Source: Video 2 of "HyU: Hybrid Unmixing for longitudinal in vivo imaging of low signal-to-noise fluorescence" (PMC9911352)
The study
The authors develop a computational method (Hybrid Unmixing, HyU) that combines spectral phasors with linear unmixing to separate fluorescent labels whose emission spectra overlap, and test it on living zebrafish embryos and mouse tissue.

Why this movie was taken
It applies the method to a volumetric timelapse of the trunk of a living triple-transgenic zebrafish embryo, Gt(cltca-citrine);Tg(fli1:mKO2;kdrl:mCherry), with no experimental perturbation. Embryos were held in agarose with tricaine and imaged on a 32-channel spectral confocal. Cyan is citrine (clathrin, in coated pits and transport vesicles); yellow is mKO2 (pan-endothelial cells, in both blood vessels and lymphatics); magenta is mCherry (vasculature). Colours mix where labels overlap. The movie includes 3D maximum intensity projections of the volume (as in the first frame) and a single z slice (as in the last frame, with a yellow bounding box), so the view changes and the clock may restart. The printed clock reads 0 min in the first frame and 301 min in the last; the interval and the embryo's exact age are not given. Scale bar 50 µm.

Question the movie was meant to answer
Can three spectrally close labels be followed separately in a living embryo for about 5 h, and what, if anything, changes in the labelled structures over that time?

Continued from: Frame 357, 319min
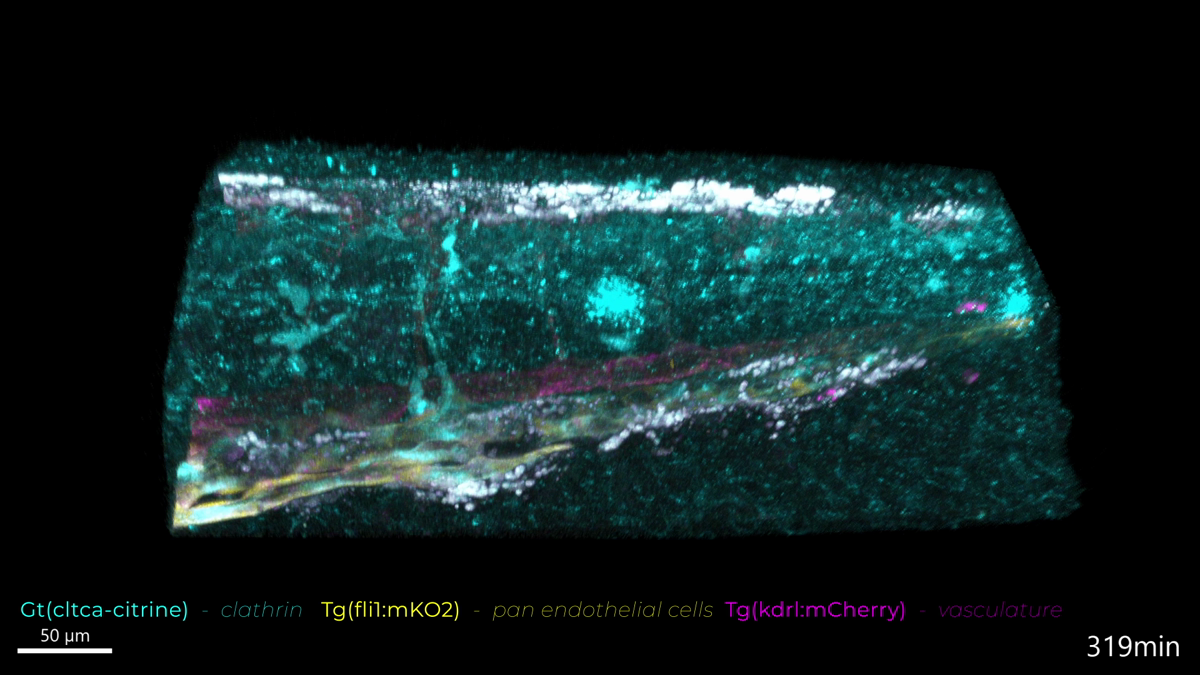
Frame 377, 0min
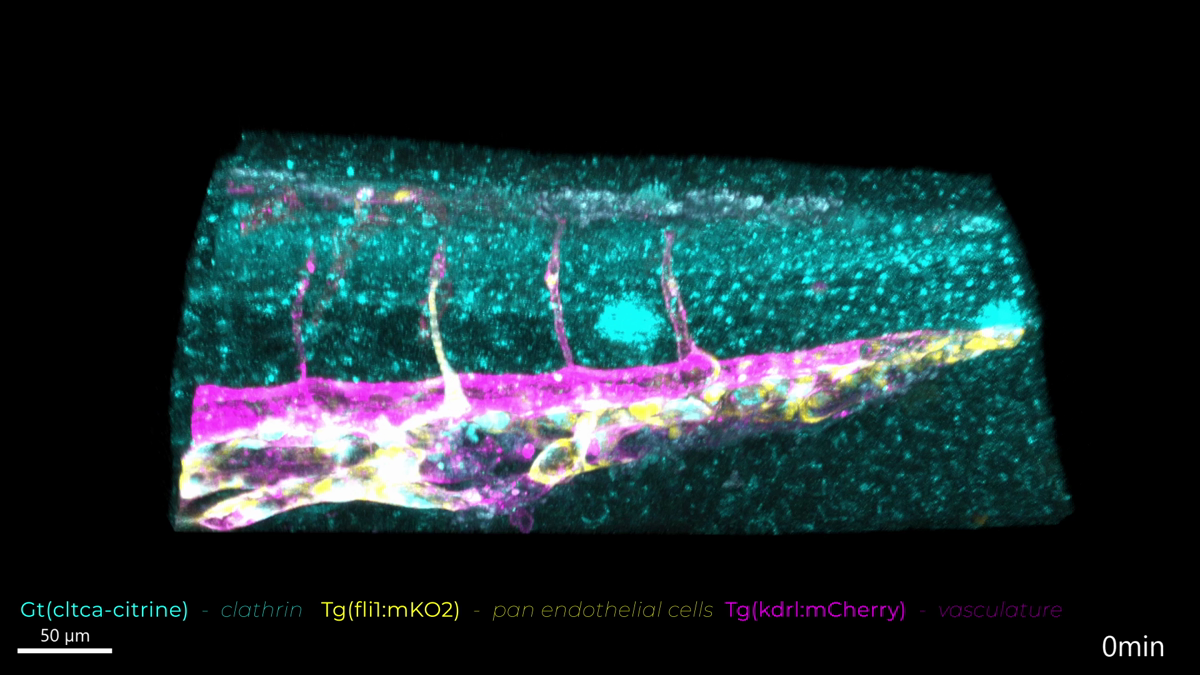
The endothelial reporters were not lost: in the step at 321 minutes, fli1:mKO2 and kdrl:mCherry return together, far too fast for new protein synthesis and maturation, so the preceding fade was a display or signal-recovery effect. The restored labels show the venous-looking vessel forking ventrally, with a kdrl-rich limb to the artery and an mKO2/citrine-labelled limb to the plexus, so the two clathrin-rich limbs at 319 were probably the bases of this mixed connection. Dorsally, a kdrl-positive arch links it to the anterior vessel, whose thin kdrl-positive limbs again reach the artery. At least one anterior vessel therefore persists where only a stub was visible before. Several bright kdrl-positive bodies lie around the vessel tip and beneath the anterior plexus, in new positions, as expected of mobile cells. This volume is then held unchanged to 339 minutes.

The clock then restarts at the original volume, so the reappearing mesh is a replay, not regrowth. Compared with that start, the final plexus has longer, more parallel channels, consistent with remodelling, and much brighter pigment-like granules. The posterior intersegmental vessels look shorter or fainter at the end, but drift in depth, or signal too weak to recover, explains that better than regression.

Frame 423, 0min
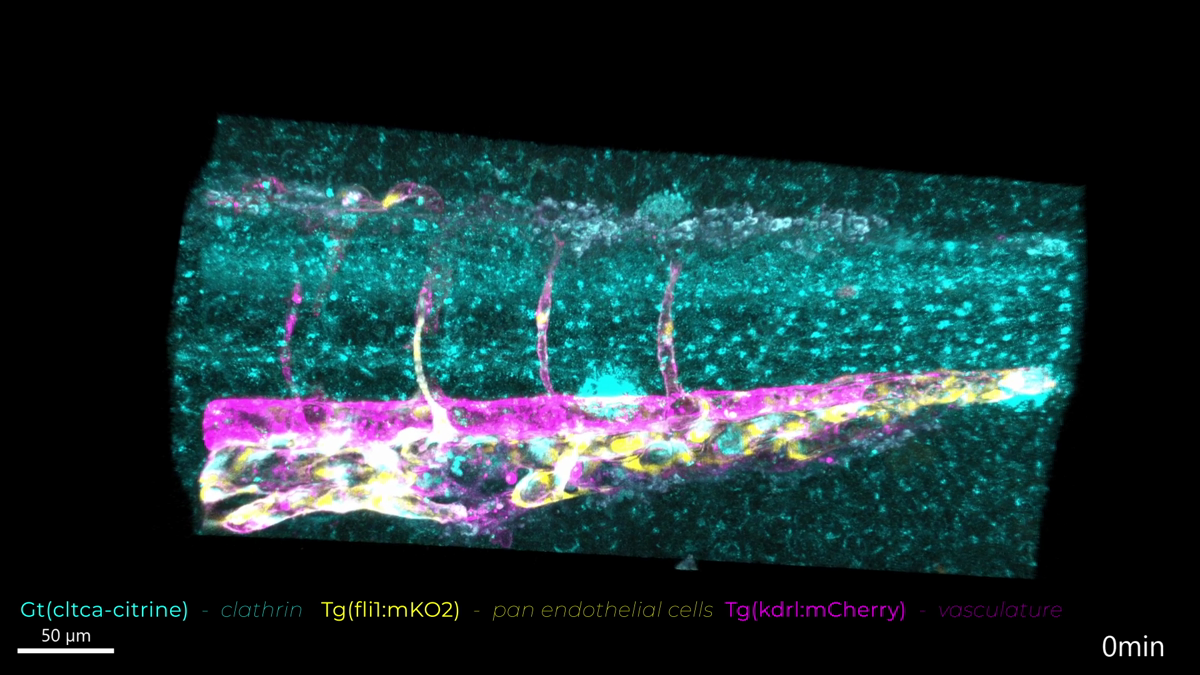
No development occurs here: the starting volume is only turning, and the clock stays at 0 min. The parallax sorts tissues by depth. The neuromast-like clathrin-citrine cluster slides ventrally until it overlaps the artery, and the tail-end clathrin patch also slides ventrally, onto the vessel tip. Their shared direction puts both on the same side of the vessels, so the patch could be another skin organ, and the tip's returning triple-label look is overlap, not new endothelial clathrin. A fainter rounded clathrin cluster emerges on the dorsal side of the granule band, shifting the opposite way. It may be a neuromast on the far flank, since lateral lines are paired.

At the posterior intersegmental vessel's base, an mKO2-rich limb curves across the artery's flank to the plexus, then foreshortens as the view turns. This may be a second venous sprout, which elsewhere in zebrafish grow from the vein to arterial vessels. My opening note, treating this neighbour as simply artery-rooted, was therefore probably too simple.

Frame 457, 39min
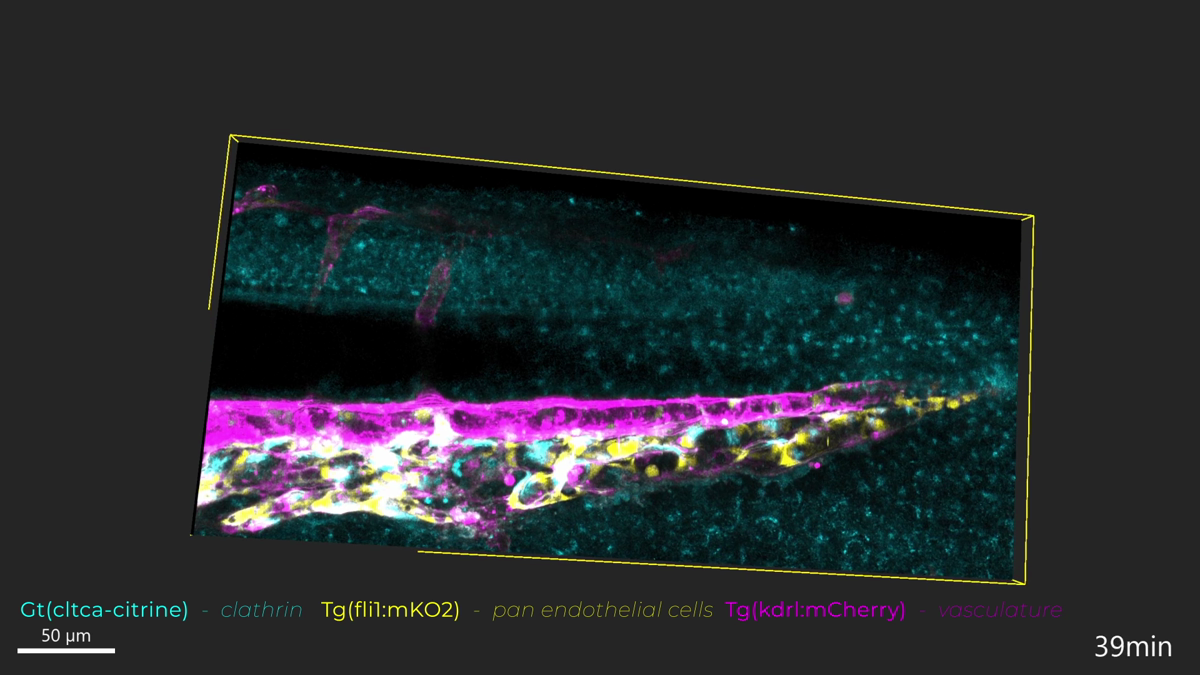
The embryo's axial tissues now separate by depth, because the projection gives way to a z slice (the view's "0 min" overlay carries on to 39 min). The anterior gap dorsal to the artery lacks clathrin-citrine puncta and probably marks the notochord, whose large vacuolated cells have little cytoplasm; the finely punctate band above it is probably neural tube. The neuromast-like cluster and dorsal granules are absent from the slice, supporting superficial positions. Toward the tail, the artery resolves into kdrl:mCherry-rich walls around a darker lumen. Rounded kdrl-positive bodies lie within the plexus in the same plane, so they are not just overlapping tissue; blood progenitors or macrophages remain plausible.

Between 20 and 24 minutes, the fli1:mKO2-positive tail-end chain appears roughly 30 µm longer in one step, too fast for sprouting, so a shift in tissue position is likelier. This matches the earlier step at 17–22 minutes. The isolated mCherry-positive body in the dorsal tail stays put, unlike an actively migrating macrophage.

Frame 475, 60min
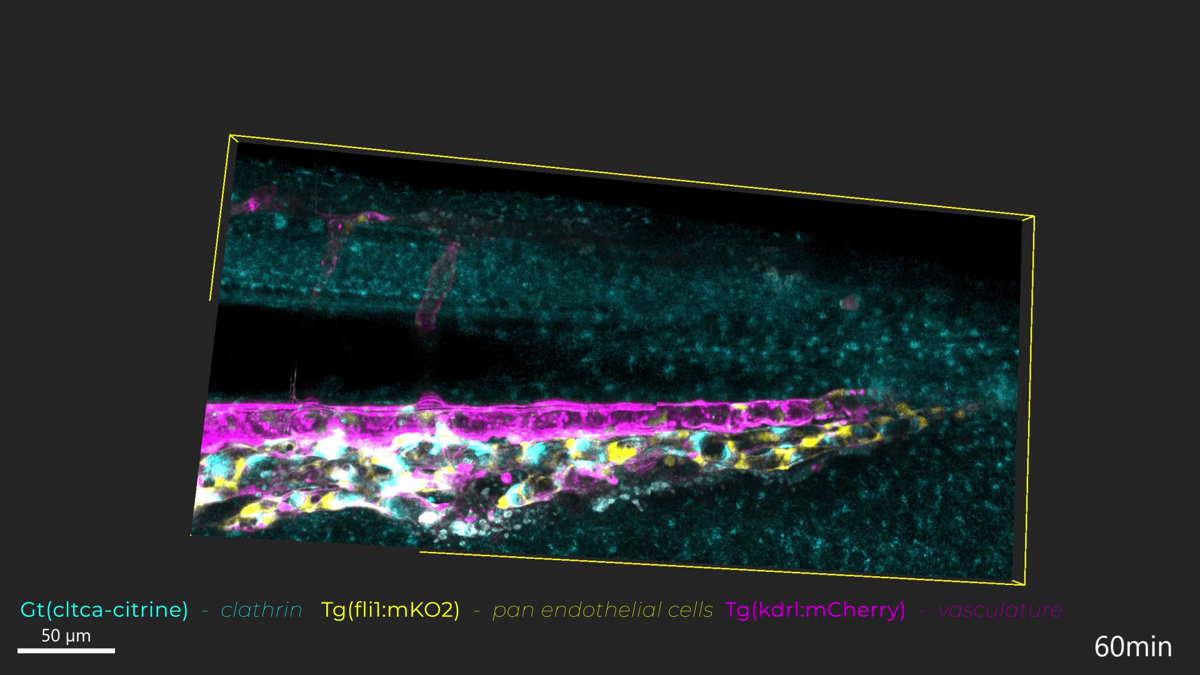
The embryo's vessels keep their layout, and most of what changes fits a shift of tissue relative to the slice. The step between 39 and 44 minutes reverses the fli1:mKO2-positive tail-end chain's sudden lengthening, supporting displacement rather than growth. After no visible change from 44 to 58 minutes, the next step shows more of the artery and the posterior intersegmental vessel as kdrl:mCherry-positive walls around a darker core. Both are probably now cut nearer their centres, so this is no evidence that lumens are newly forming.

Small ring-like granules, positive in all three channels, appear beneath the plexus in the first step and become plentiful by 60 minutes, with fainter ones dorsally. Maturing pigment cells remain likely, though the shift could also bring them into view. Their presence in the slice weakens my earlier claim that the dorsal granules are only superficial.

A compact kdrl-positive body beside the mKO2-lined loop stays put, so it behaves more like a lodged cell than a circulating one, while the loop narrows again, as in the projection.

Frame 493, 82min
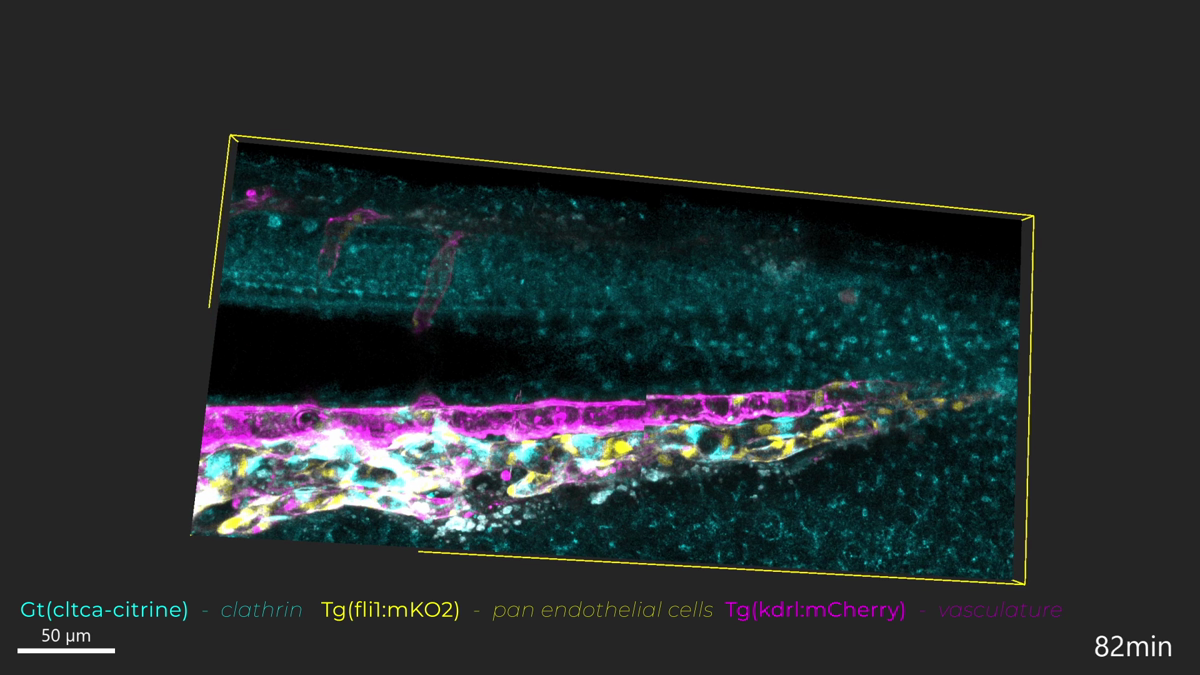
The caudal vessels keep their layout, while the endothelial mesh of the plexus appears to rearrange. Nothing changes until 79 minutes, then everything changes by 82. With the earlier steps, this suggests one new volume about every 20 minutes, so blood cells in flow cannot be matched between volumes.

In the anterior plexus, the ventral channel's walls now run as longer, more parallel strands, and the fli1:mKO2-lined loop narrows to a slimmer outline. Endothelial cells are probably realigning and merging channels; in other zebrafish work, ventral plexus capillaries lose their loops between about 36 and 54 hours as they become the caudal vein (PMC8318303). However, a step in the artery's kdrl:mCherry-positive wall, slight at the same place in the earlier volumes, is now abrupt. It is probably a stitching seam between regions imaged at different moments. The tissue therefore shifted during acquisition, which could also account for the artery's slimmer profile and the loss of mKO2 from the dorsal arch.

The compact kdrl-positive body beside the loop remains, again favouring a lodged cell. The ring-like granules beneath the plexus also persist, supporting a real cell population, probably pigment cells.

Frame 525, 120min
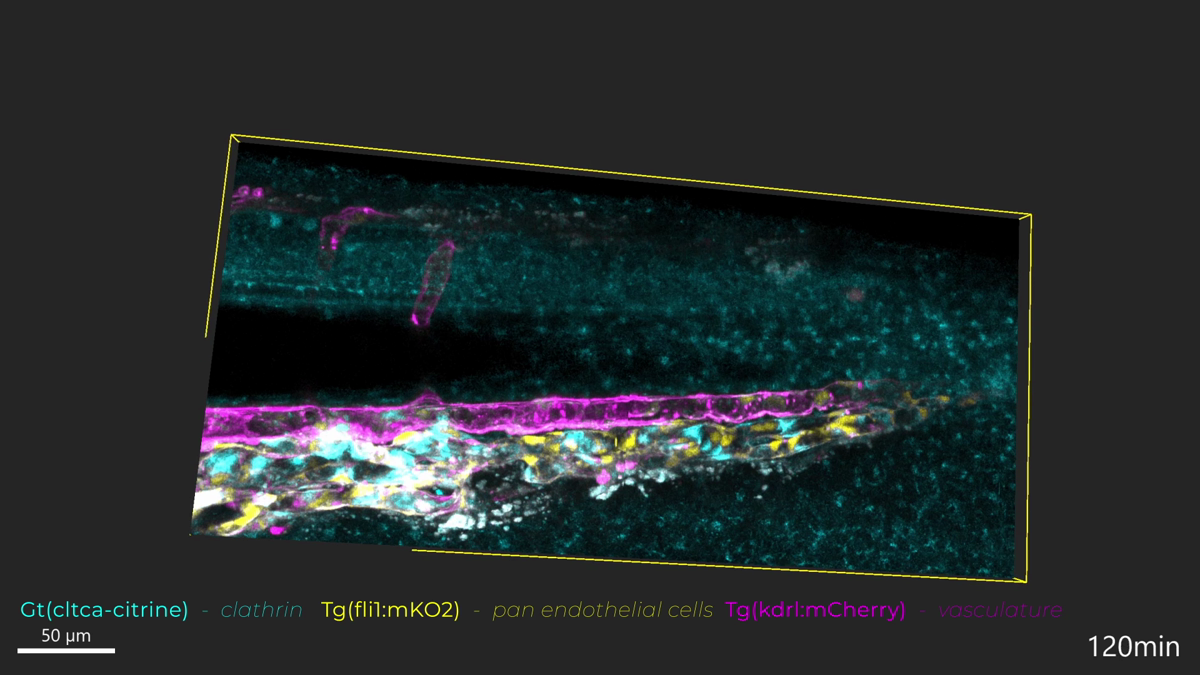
Small kdrl:mCherry-positive cells probably redistribute around the plexus while the caudal vessels keep their layout. The changes come only in the 96–101 and 115–120 minute steps. In the first, the compact body beside the fli1:mKO2-lined loop disappears and two or more appear about 50 µm tailward, just beneath the plexus, with another below its anterior part. My lodged-cell reading therefore holds only until 96 minutes. One of them may have crept there at a few micrometres per minute, as macrophages can, but unrelated cells entering the slice are equally possible. The new bodies then stay nearly put through 120.

The mKO2-lined loop shortens and by 120 is hard to distinguish from the adjoining mesh, consistent with endothelial channels merging, or with the loop leaving the slice. The pigment-like granules now form larger, irregular clumps, probably pigment cells maturing or spreading. The artery's wall break is gone, supporting a seam rather than injury, and its kdrl-positive walls bound a clearer lumen, probably because it is cut nearer its centre.

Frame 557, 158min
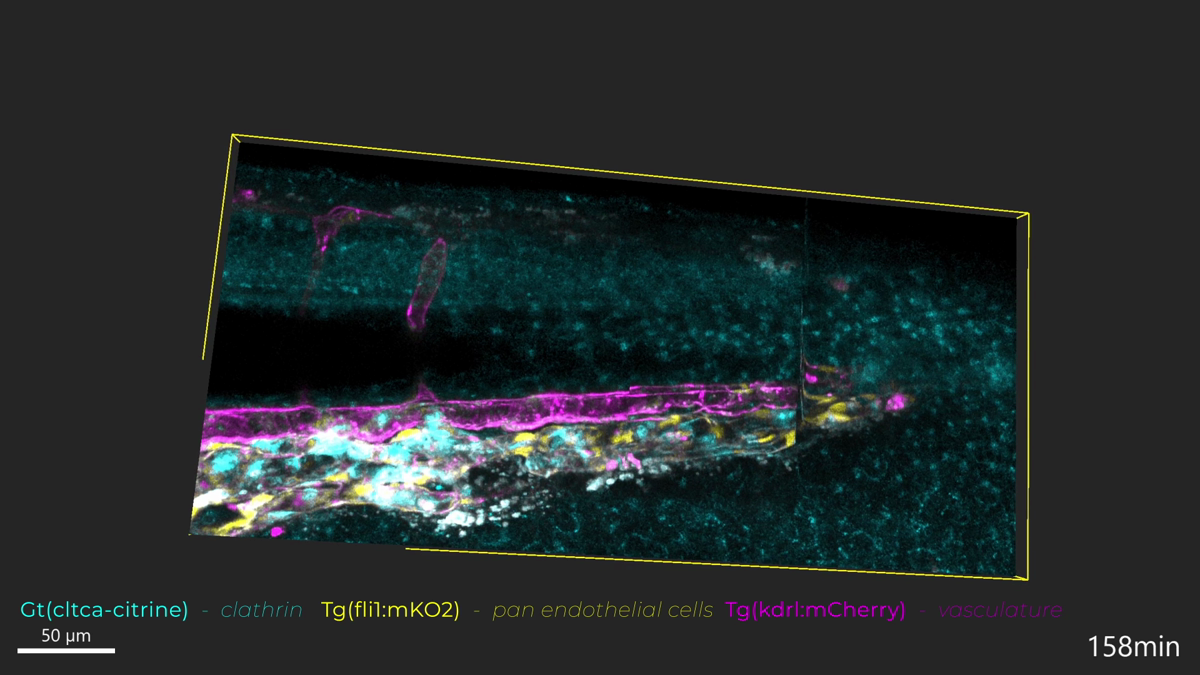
The caudal vessels keep their layout, while a few kdrl:mCherry-positive cells beneath the plexus change form. Nothing moves until 139 minutes; everything then changes by 142 and holds to 158, so this is one new volume. In it, the large rounded body is gone, and smaller, bent bodies lie in about the same place. Macrophages changing shape is plausible, though different cells entering the slice is too. The body beneath the anterior plexus barely moves.

The plexus walls toward the tail now run as finer, more parallel strands. This is consistent with remodelling, but the artery's walls are doubled midway, as if two misaligned views overlap, and such overlap would also multiply plexus strands. The artery and plexus break at a further seam near the tail, and the displaced artery end probably explains the "spur" that I noted at 141 minutes in the projection. The body at the vessel tip, seen then too, lies in this plane, but may also have been shifted in.

Anteriorly, a faint kdrl-positive thread now runs from the dorsal arch toward the artery, more likely a vessel grazed by the slice than a new sprout.

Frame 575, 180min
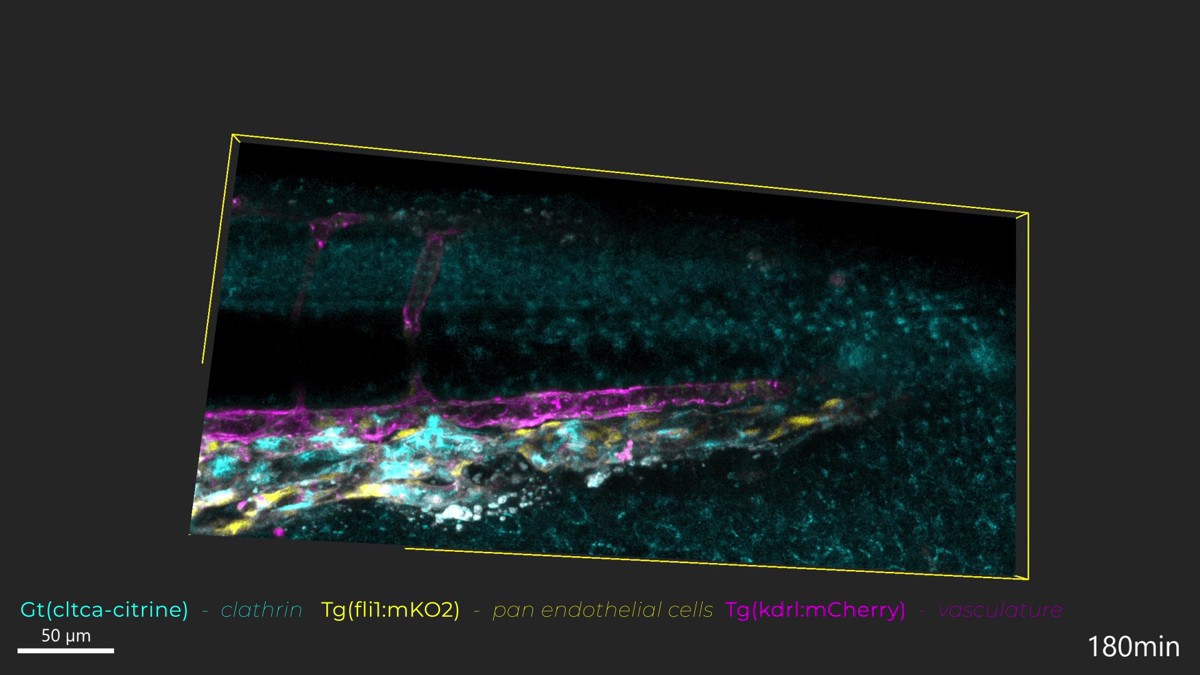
The embryo's vessels keep their layout, and the two new volumes (by 163 and by 180 minutes) mostly reveal connections already there. The faint kdrl:mCherry-positive thread from the anterior dorsal arch vanishes at 163, then returns at 180 running down toward a nub on the artery. That supports my reading of a vessel grazed by the slice, not a sprout. The neighbouring intersegmental vessel seems interrupted beside the probable notochord, but these vessels run around the notochord's flank, so a near-midline slice would miss that stretch; a faint link shows at 180.

The kdrl-positive body at the vessel tip persists at 163 although the seam is gone, so it is a real cell or cell fragment rather than a seam effect. It disappears at 180 as the artery's tail end also shortens, so a depth change is likelier than departure.

The kdrl-positive bodies beneath the plexus barely move, which suggests resident cells. Beside them, a dark pocket holding rounded granules becomes clearer and persists, perhaps an open plexus channel or a pigment cell blocking light.

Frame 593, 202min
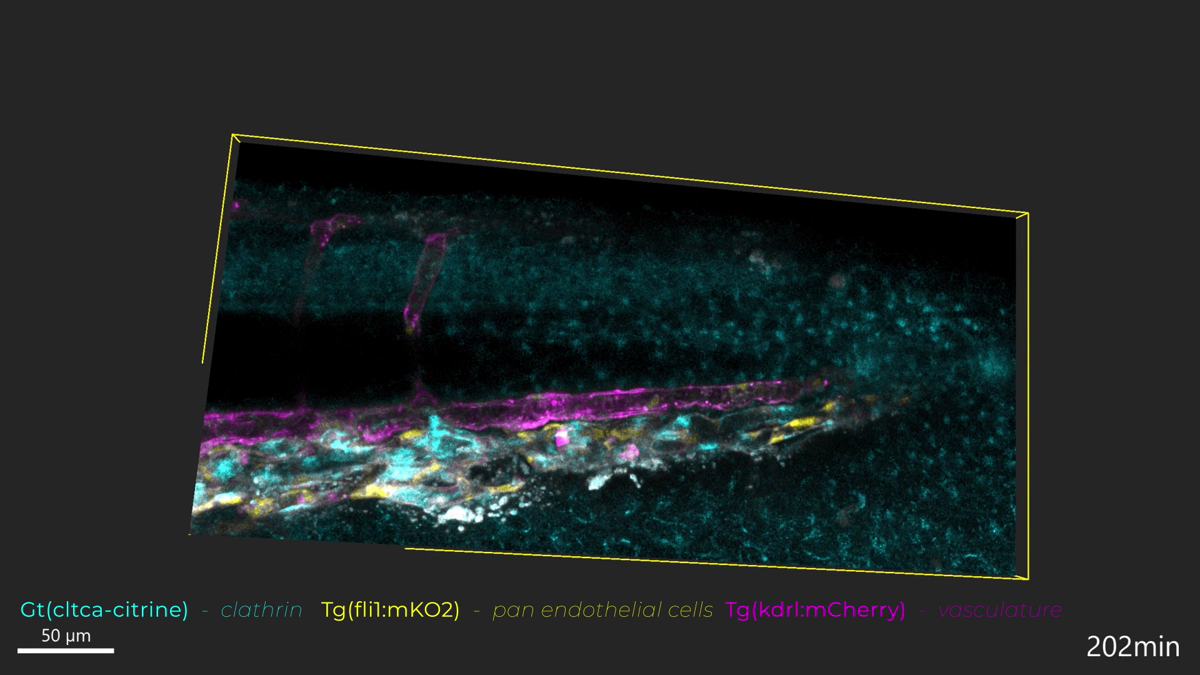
The caudal vessels keep their layout, while rounded kdrl:mCherry-positive cells in and around the plexus probably turn over or change shape. The embryo looks unchanged until 199 minutes, and a single new volume appears by 202. In it, a compact kdrl-positive body sits within the plexus just below the artery, where none was evident, and the irregular body about 35 µm tailward becomes rounder and paler. A macrophage or blood progenitor rounding up would fit, but so would a different cell in the slice. The body beneath the anterior plexus disappears as the neighbouring fli1:mKO2-rich strands dim, so a local depth shift probably removed it.

The artery's tail end lengthens again, supporting my view that its shortening at 180 was a depth change. The thread and link beside the notochord fade once more, as expected of vessels grazed by the slice. The granule-filled dark pocket persists. So does a clathrin-citrine-rich spike at the plexus's dorsal edge, which is probably the root of the venous-looking vessel cut by the slice: it occupies the place of the triple-labelled root seen at the start, now with little mKO2 or mCherry left.

